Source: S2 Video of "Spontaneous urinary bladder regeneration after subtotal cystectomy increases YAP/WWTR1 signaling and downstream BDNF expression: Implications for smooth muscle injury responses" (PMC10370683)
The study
The authors study how the urinary bladder responds to removal of a large part of it (subtotal cystectomy), compared with simple incision and outlet obstruction in rats, and with scratch wounds in cultured human bladder smooth muscle cells. They ask what YAP/WWTR1 and BDNF signalling do in these responses.

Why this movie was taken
It is part of the live imaging of whole bladder tissue kept in culture. Bladders came from 12-week-old mice; 50-75% of the bladder was removed ex vivo and the rest sutured. AAV6-GFP was injected into the bladder wall at six sites to help show smooth muscle cells; green is GFP, and only some regions are labelled. Single panel, time-lapse on a spinning disk confocal microscope. Imaging was overnight, but the frame interval and the length of this clip are not given and no clock is visible in the frames supplied. Two scale bars overlap: the smaller reads 50 µm; the larger one's label is partly hidden and uncertain.

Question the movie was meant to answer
What, if anything, do labelled cells in the bladder wall do over time after ex vivo cystectomy?

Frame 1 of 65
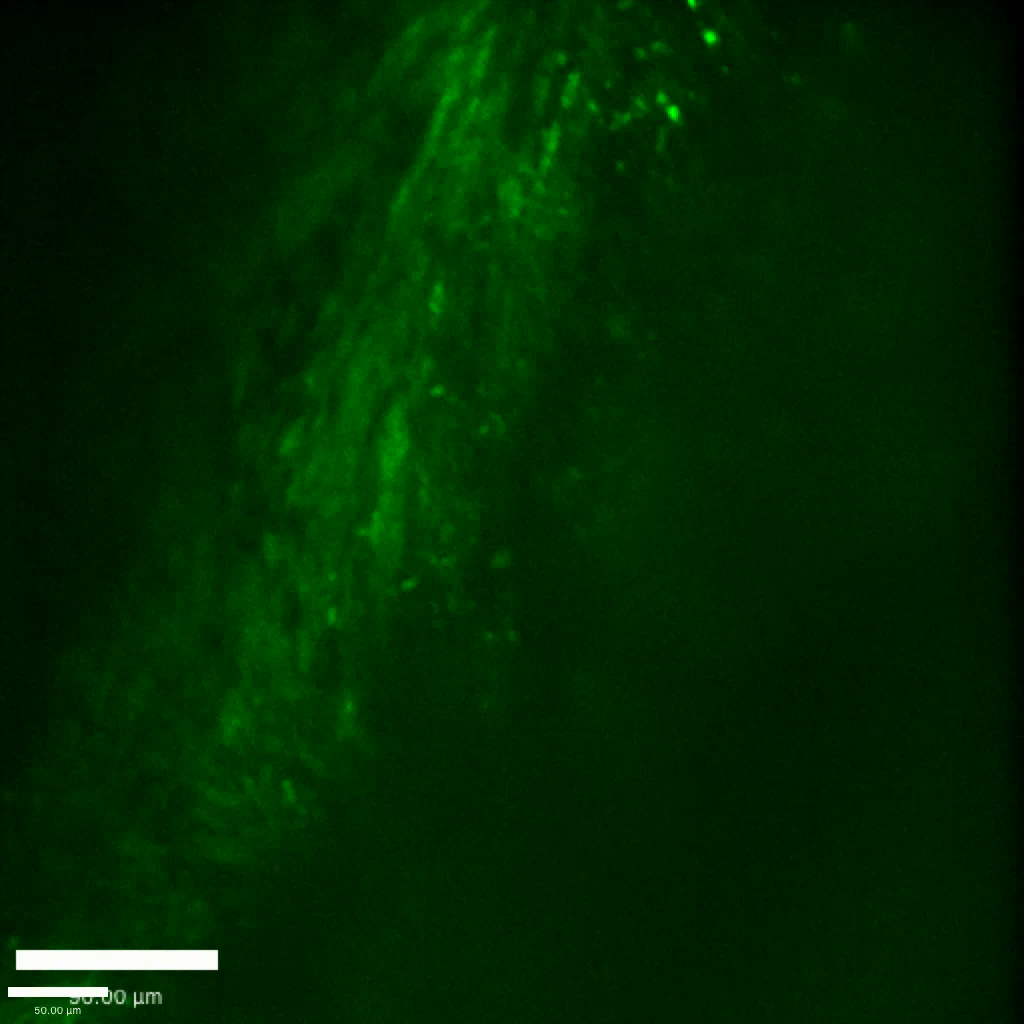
The bladder wall is a layered sac: urothelium lines the lumen, connective tissue lies beneath it, and outside that is the detrusor, interlacing bundles of spindle-shaped smooth muscle cells in a collagen- and elastin-rich matrix. The detrusor normally relaxes as urine fills the sac and shortens together to empty it, so its cells are built to bear and sense stretch. Removing 50-75% of the organ and suturing the rest cuts bundles and redistributes tension, the kind of mechanical change that YAP/WWTR1 respond to in other tissues. The culture has no blood supply or incoming immune cells, so the movie asks what the wall's resident cells can do on their own.

At the start, the GFP signal picks out what is probably a detrusor bundle: long, roughly parallel strands run together along one axis, with a few brighter spindle-like segments where cells may carry more GFP. The tissue alongside is nearly dark, which may mean untransduced or out-of-focus tissue rather than absence of cells. Small, bright, compact bodies lie along one flank; they could be rounded cells, cell fragments or autofluorescent material. The fibre alignment looks preserved here, but one frame cannot show contraction or migration, and the cut edge cannot be identified.

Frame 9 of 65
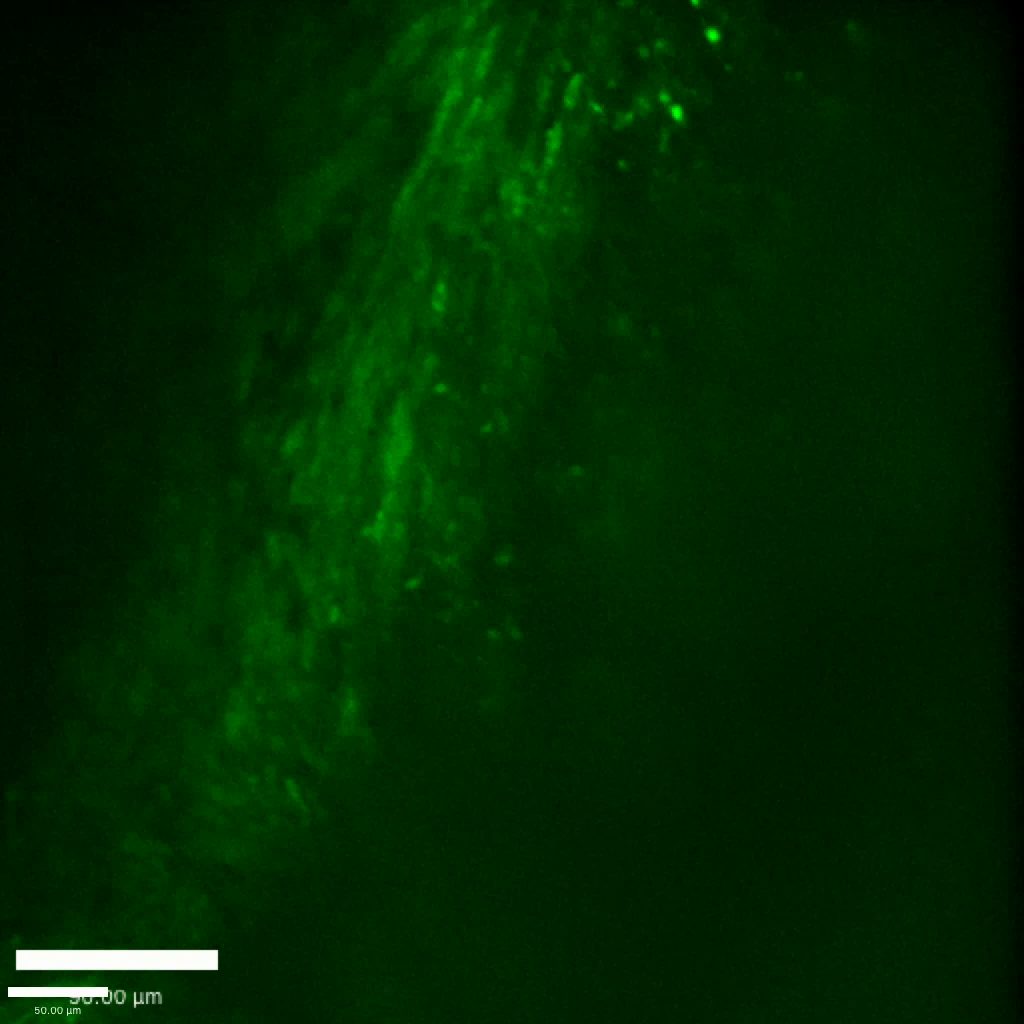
The detrusor bundle is holding its arrangement: its strands keep their alignment and spacing, with no clear sign of shortening, buckling or a cell leaving the bundle. The strands and the small bright bodies along the flank shift together by only a few micrometres at most. That fits the whole wall settling, relaxing slightly or drifting better than cells crawling independently. The bright bodies keep their positions relative to one another, so they are not behaving like fast-moving cells over this stretch, though slow cells or trapped debris remain possible.

A thin, kinked strand crossing the upper bundle becomes easier to see while neighbouring detail softens. The wall has probably tilted or moved slightly through the focal plane, so this need not be a new process. Isolated bladder muscle can contract spontaneously within seconds, and such brief twitches could fall between frames. Any slower repair movement is not yet evident.

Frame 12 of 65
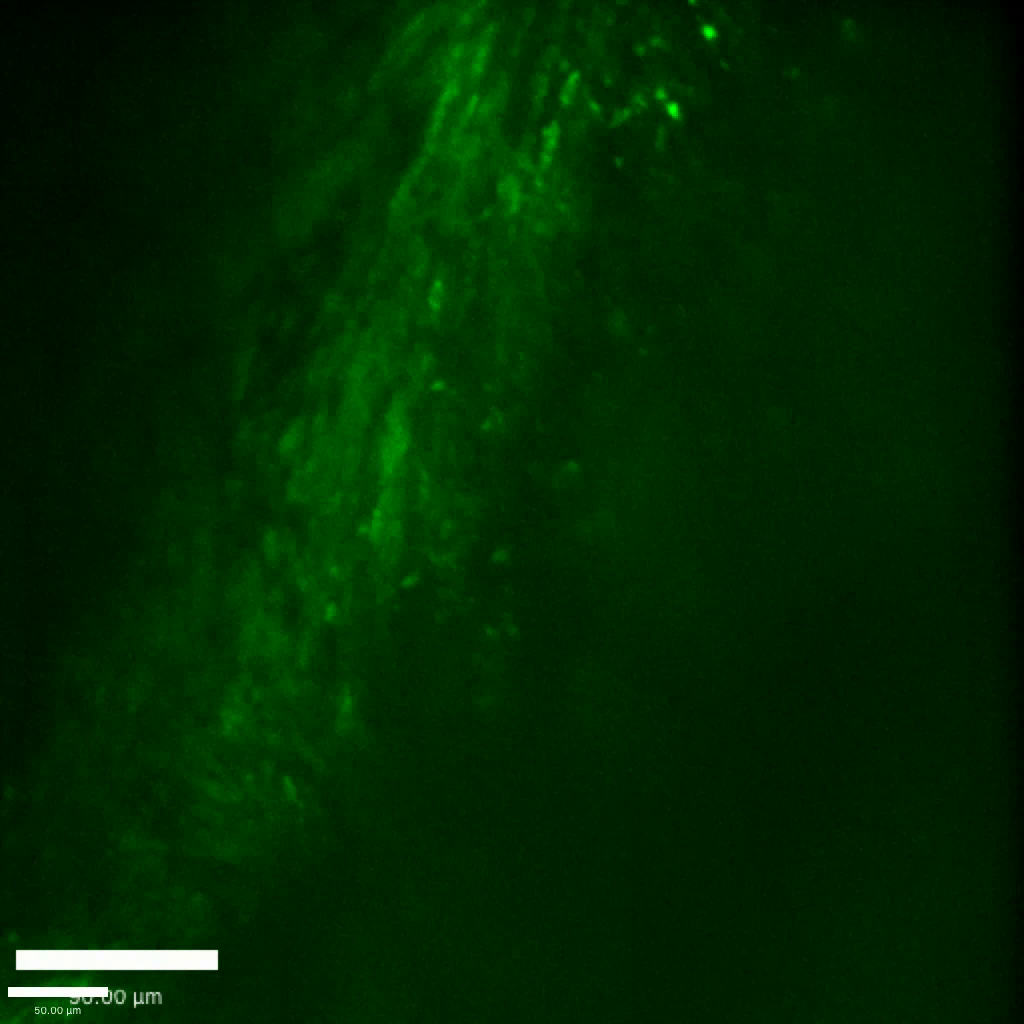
The detrusor bundle is still being carried as one piece rather than rearranging, but the direction has turned. Its strands, the brighter spindle-like segments and the compact bodies along the flank all move by about 2 µm, mostly across the fibres, back over the small sideways step they had just made, with about 1 µm of new movement along the fibre axis. Their spacing changes by less than 1 µm. Active shortening of this bundle should draw its labelled points closer along its length, and crawling cells should change neighbours; neither is evident. A sideways step that undoes itself does not look like one-way settling of the matrix. The whole wall may have rocked, as in a contraction or relaxation elsewhere, or the dish may have moved.

The kinked strand that stood out across the upper bundle has faded again, supporting the earlier reading that it passed through focus rather than grew. A small pair of bodies beside the bundle now looks more merged, but nearby detail softens too, so this is not good evidence of cell contact or movement. The resident cells show no clear repair response yet.

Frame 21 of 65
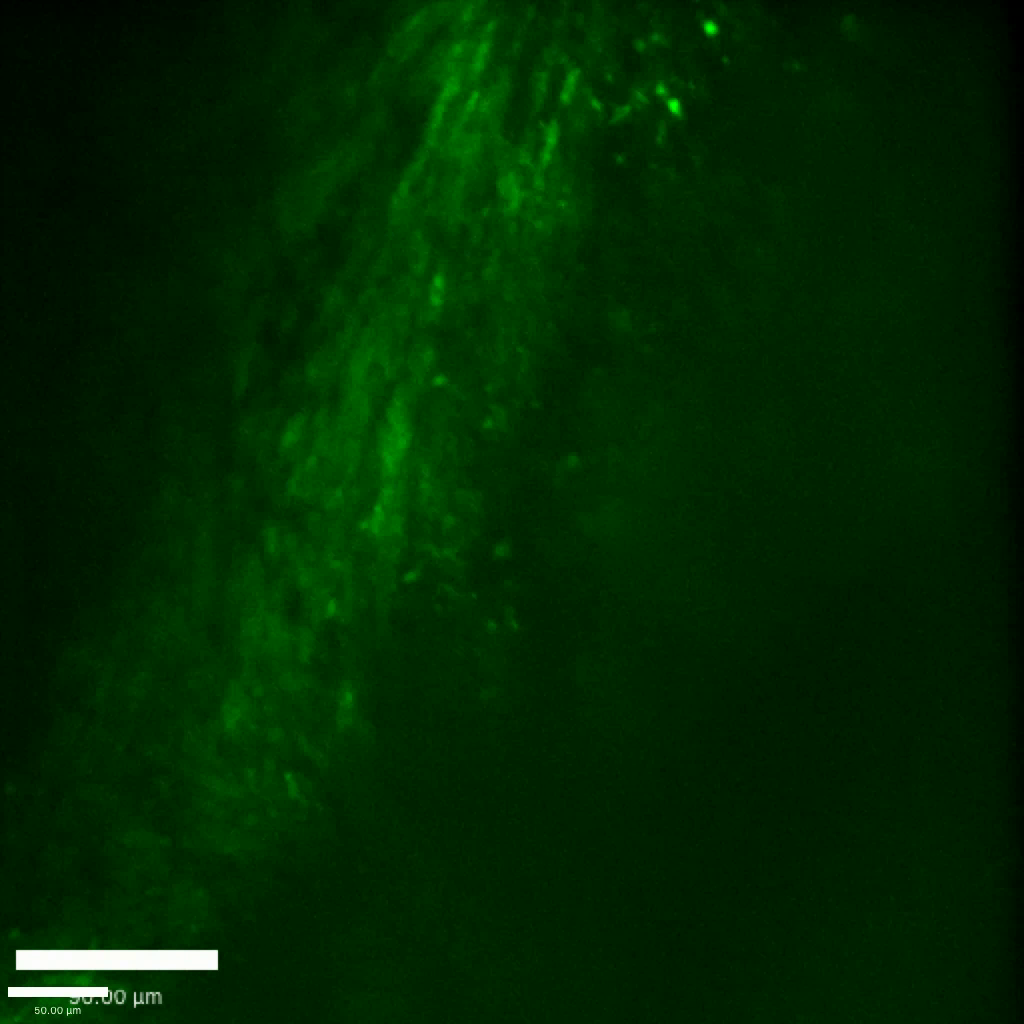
The detrusor bundle still behaves as a passively carried piece of wall. Its spindle-like segments and the compact bodies along its flank, from one end of the view to the other, move together by about 2-3 µm, roughly along the fibres. Shortening within this stretch should have drawn the two ends closer, and crawling cells should have changed neighbours; neither is seen. Most of the shift comes in the first half of the interval and then it nearly stops. That could be tissue creep under the sutures settling out, but stage drift or a pull from muscle outside the view would look similar.

The pair of bodies beside the bundle that seemed to merge now separates clearly again, so that was focus rather than cell contact. Fine strands and dark gaps in the bundle also sharpen without clear displacement, probably because a slightly different depth is in view. Labelled cells show no repair migration so far.

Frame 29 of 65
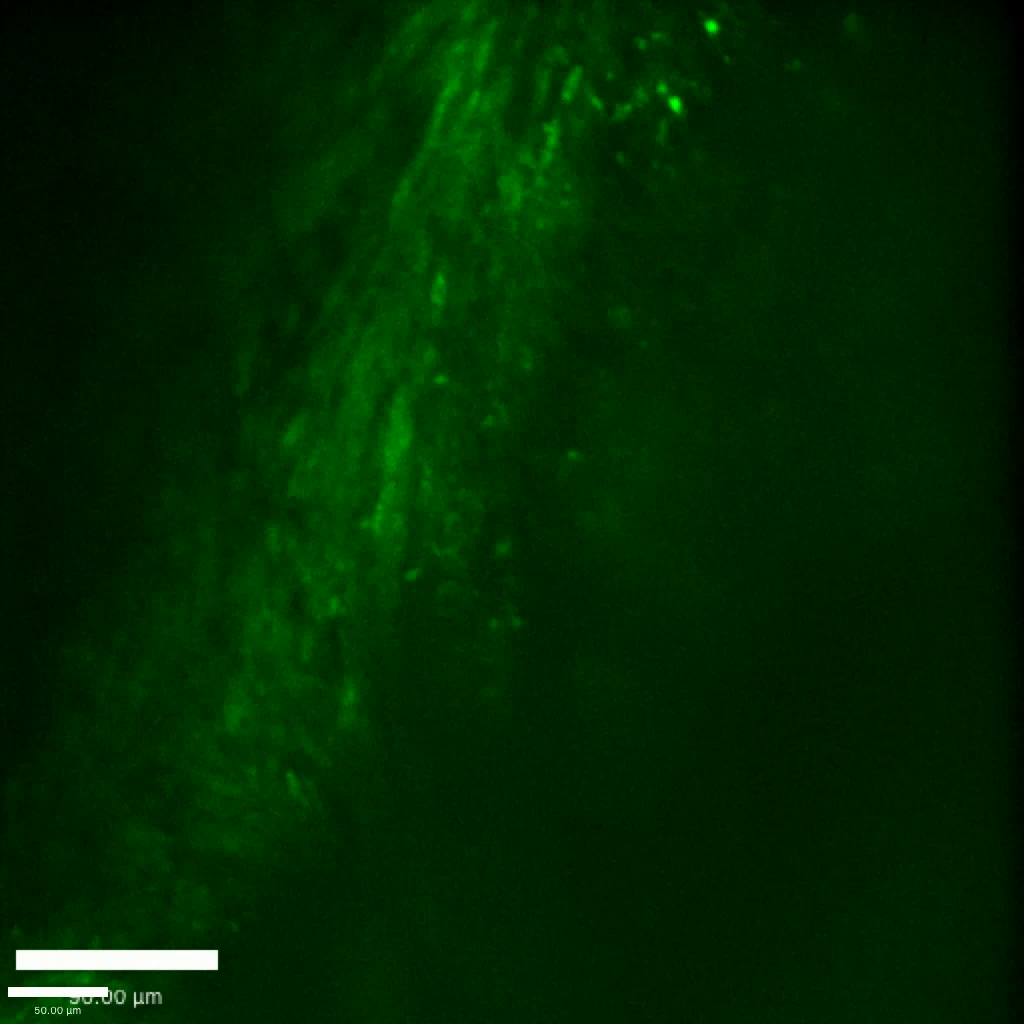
The detrusor bundle moves only slightly within its own plane: its spindle-like segments and flank bodies shift by about 1 µm, and their spacing holds along the whole stretch. This small shift includes as much movement across the fibres as along them, and it comes in the first part of the interval, after which the bundle barely moves. A viscoelastic matrix settling under a new load could slow like this, but so could stage drift or a lull in muscle tone elsewhere. There is no measurable shortening and no exchange of neighbours.

What does change is the depth of wall being sampled. Faint rounded outlines emerge beside the lower half of the bundle, a blurred body farther out becomes compact, and dark gaps among the strands soften. These changes are spread over several structures that stay in place, so the wall has probably sagged, swelled or drifted through focus, rather than cells rounding up or arriving. The rounded outlines could be cells or vacuole-like spaces at another depth; GFP alone cannot identify them.

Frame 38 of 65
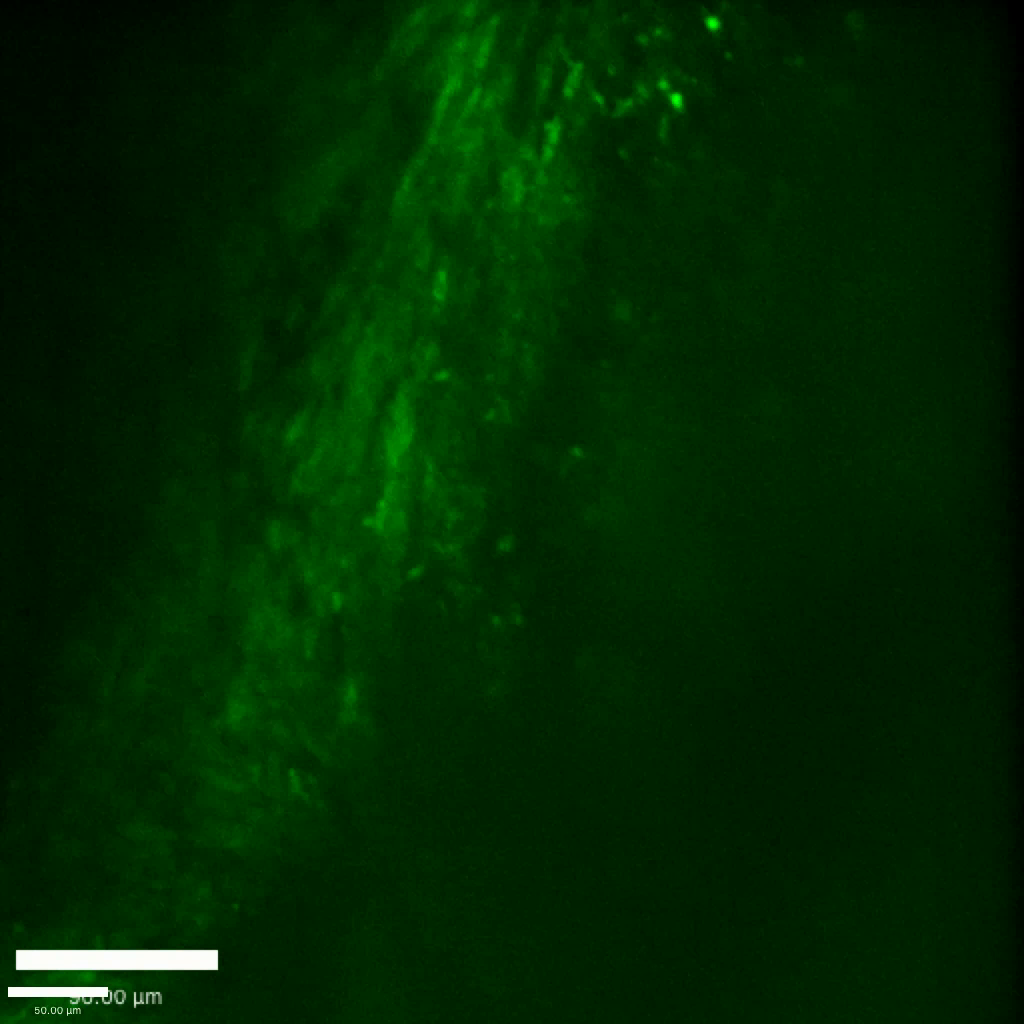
The detrusor bundle is moving again as a mechanical unit. Its spindle-like segments and flank bodies are carried another 2 µm or so, mainly along the fibre axis, in the same general direction as before, with the middle and lower bundle also swinging about 1 µm sideways. The distance between landmarks at the two ends of the bundle holds to within about a micrometre, so this stretch as a whole is being pulled or drifting rather than shortening. Slow matrix creep, muscle tone elsewhere in the wall or stage drift would all fit.

One rounded outline beside the lower bundle has broken up, while another, next to the large spindle-like segment, becomes easier to see, and nearby structures stay in place. This supports a depth change over loss or departure of those cells. No traceable labelled cell leaves its neighbours, so repair migration remains unseen; unlabelled cells could still be moving.

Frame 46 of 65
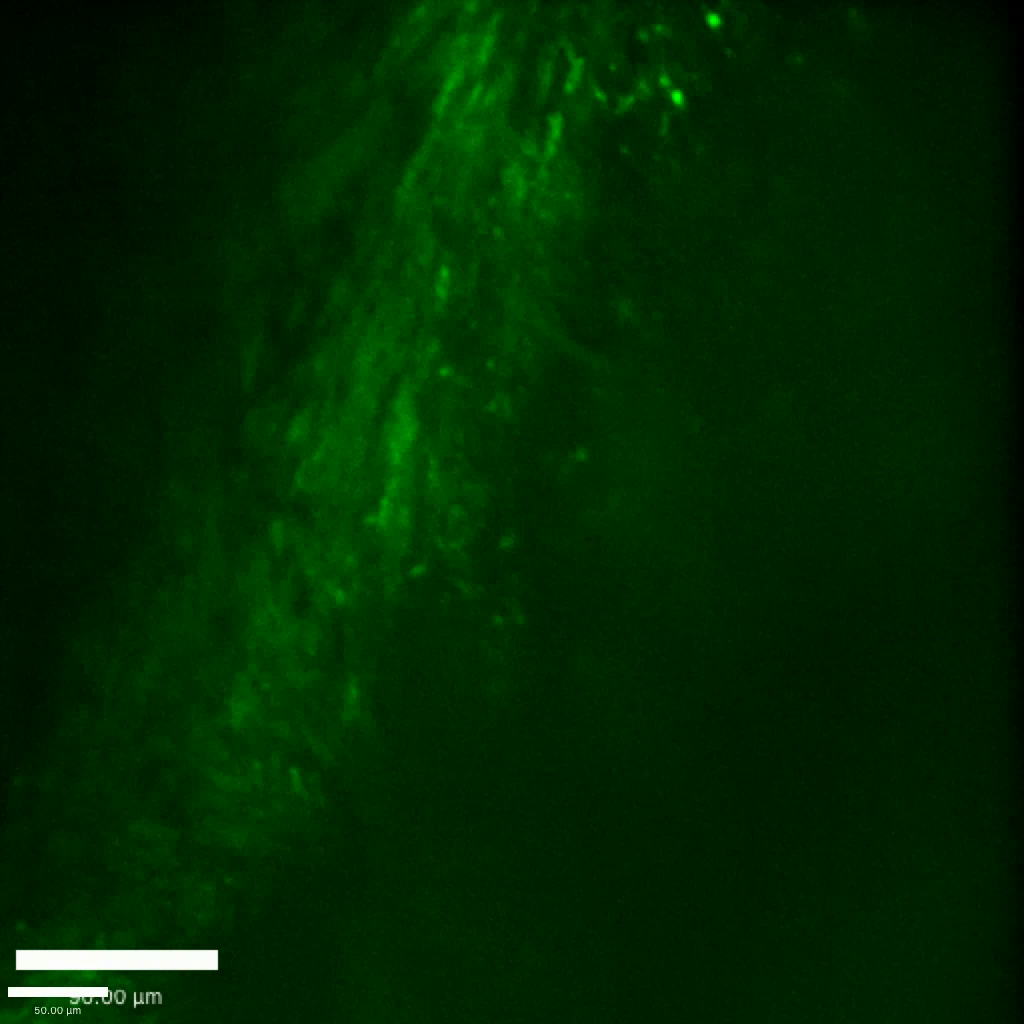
The detrusor bundle is still carried almost as a block, with no sign of overall shortening: its spindle-like segments and most flank bodies advance another 1.5-2.5 µm, in the same direction as before, and the spacing between the ends holds to within about 1 µm.

The clearest change is beside the upper-middle bundle, where a faint, curved strand about 40 µm long fans out into the darker tissue, distinct only at the end of the interval. It could be a cell sending out a process, but such a process should extend from the bundle outward. Here a faint trace of the outer part comes first, shortly before the whole length appears. Small bodies nearby sharpen while an isolated flank body blurs, so the wall has more likely shifted slightly in depth and exposed an existing fibre or obliquely running muscle cell. Detrusor bundles do branch and cross at angles, which would fit.

If the strand lengthens or bends while its neighbours stay in focus, outgrowth becomes more credible. No labelled cell body has yet left the bundle.

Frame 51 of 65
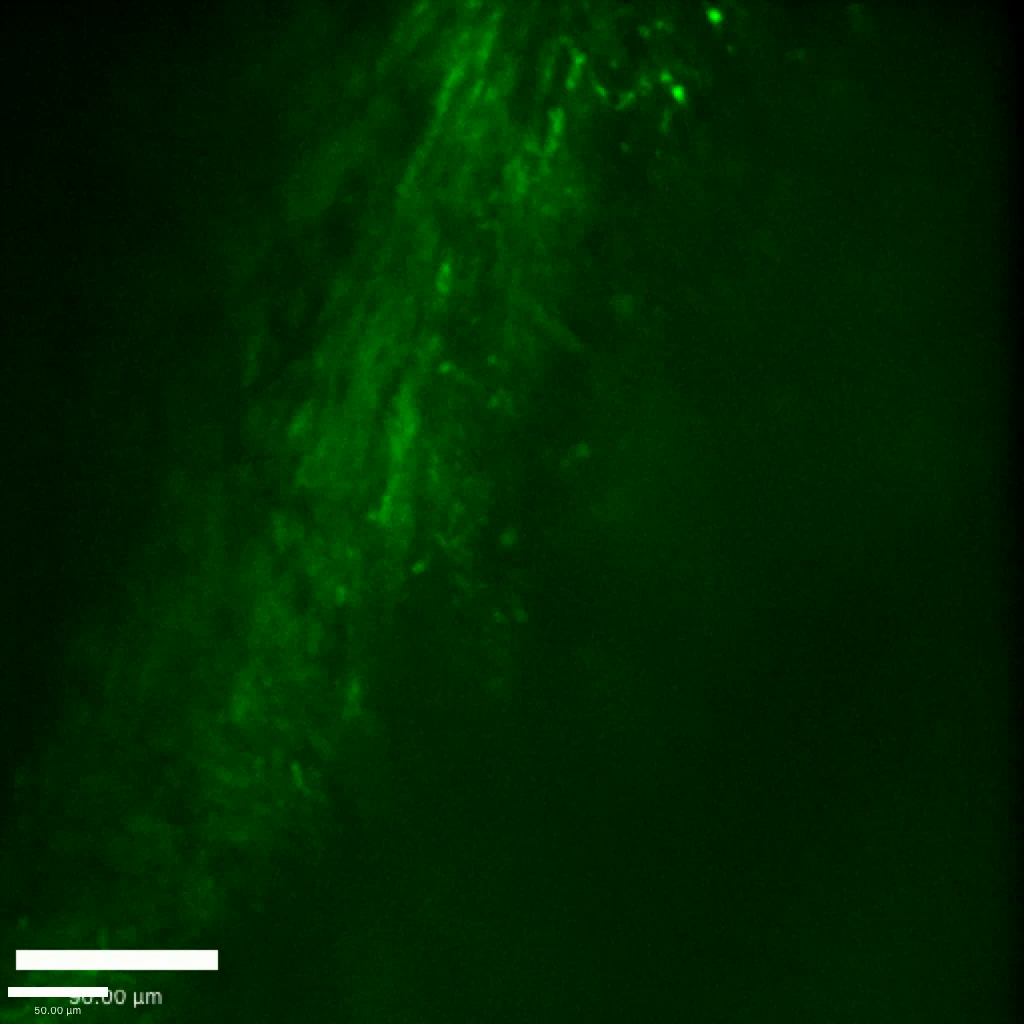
The detrusor bundle continues to be carried along its fibre axis without overall shortening. The upper bundle advances by about 2-2.5 µm and the lower bundle by about 1.5 µm, so this stretch is drawn out very slightly, by less than 1 µm, rather than gathered in. This is about as much travel as over the previous, longer interval, so the pull or drift is uneven; changing muscle tone elsewhere, continued creep and stage movement all remain possible.

The strand beside the upper-middle bundle fails the outgrowth test: instead of lengthening, it looks straighter and broader, and its visible outer end lies roughly 10-15 µm closer to the bundle. A retracting process is possible. However, a kinked strand reappears across the upper bundle, probably the one seen earlier, while the rounded outlines lower down fade and an isolated flank body blurs. The wall has therefore probably shifted in depth again, bringing a different part of an oblique fibre or muscle cell into focus. No labelled cell body changes neighbours or leaves.

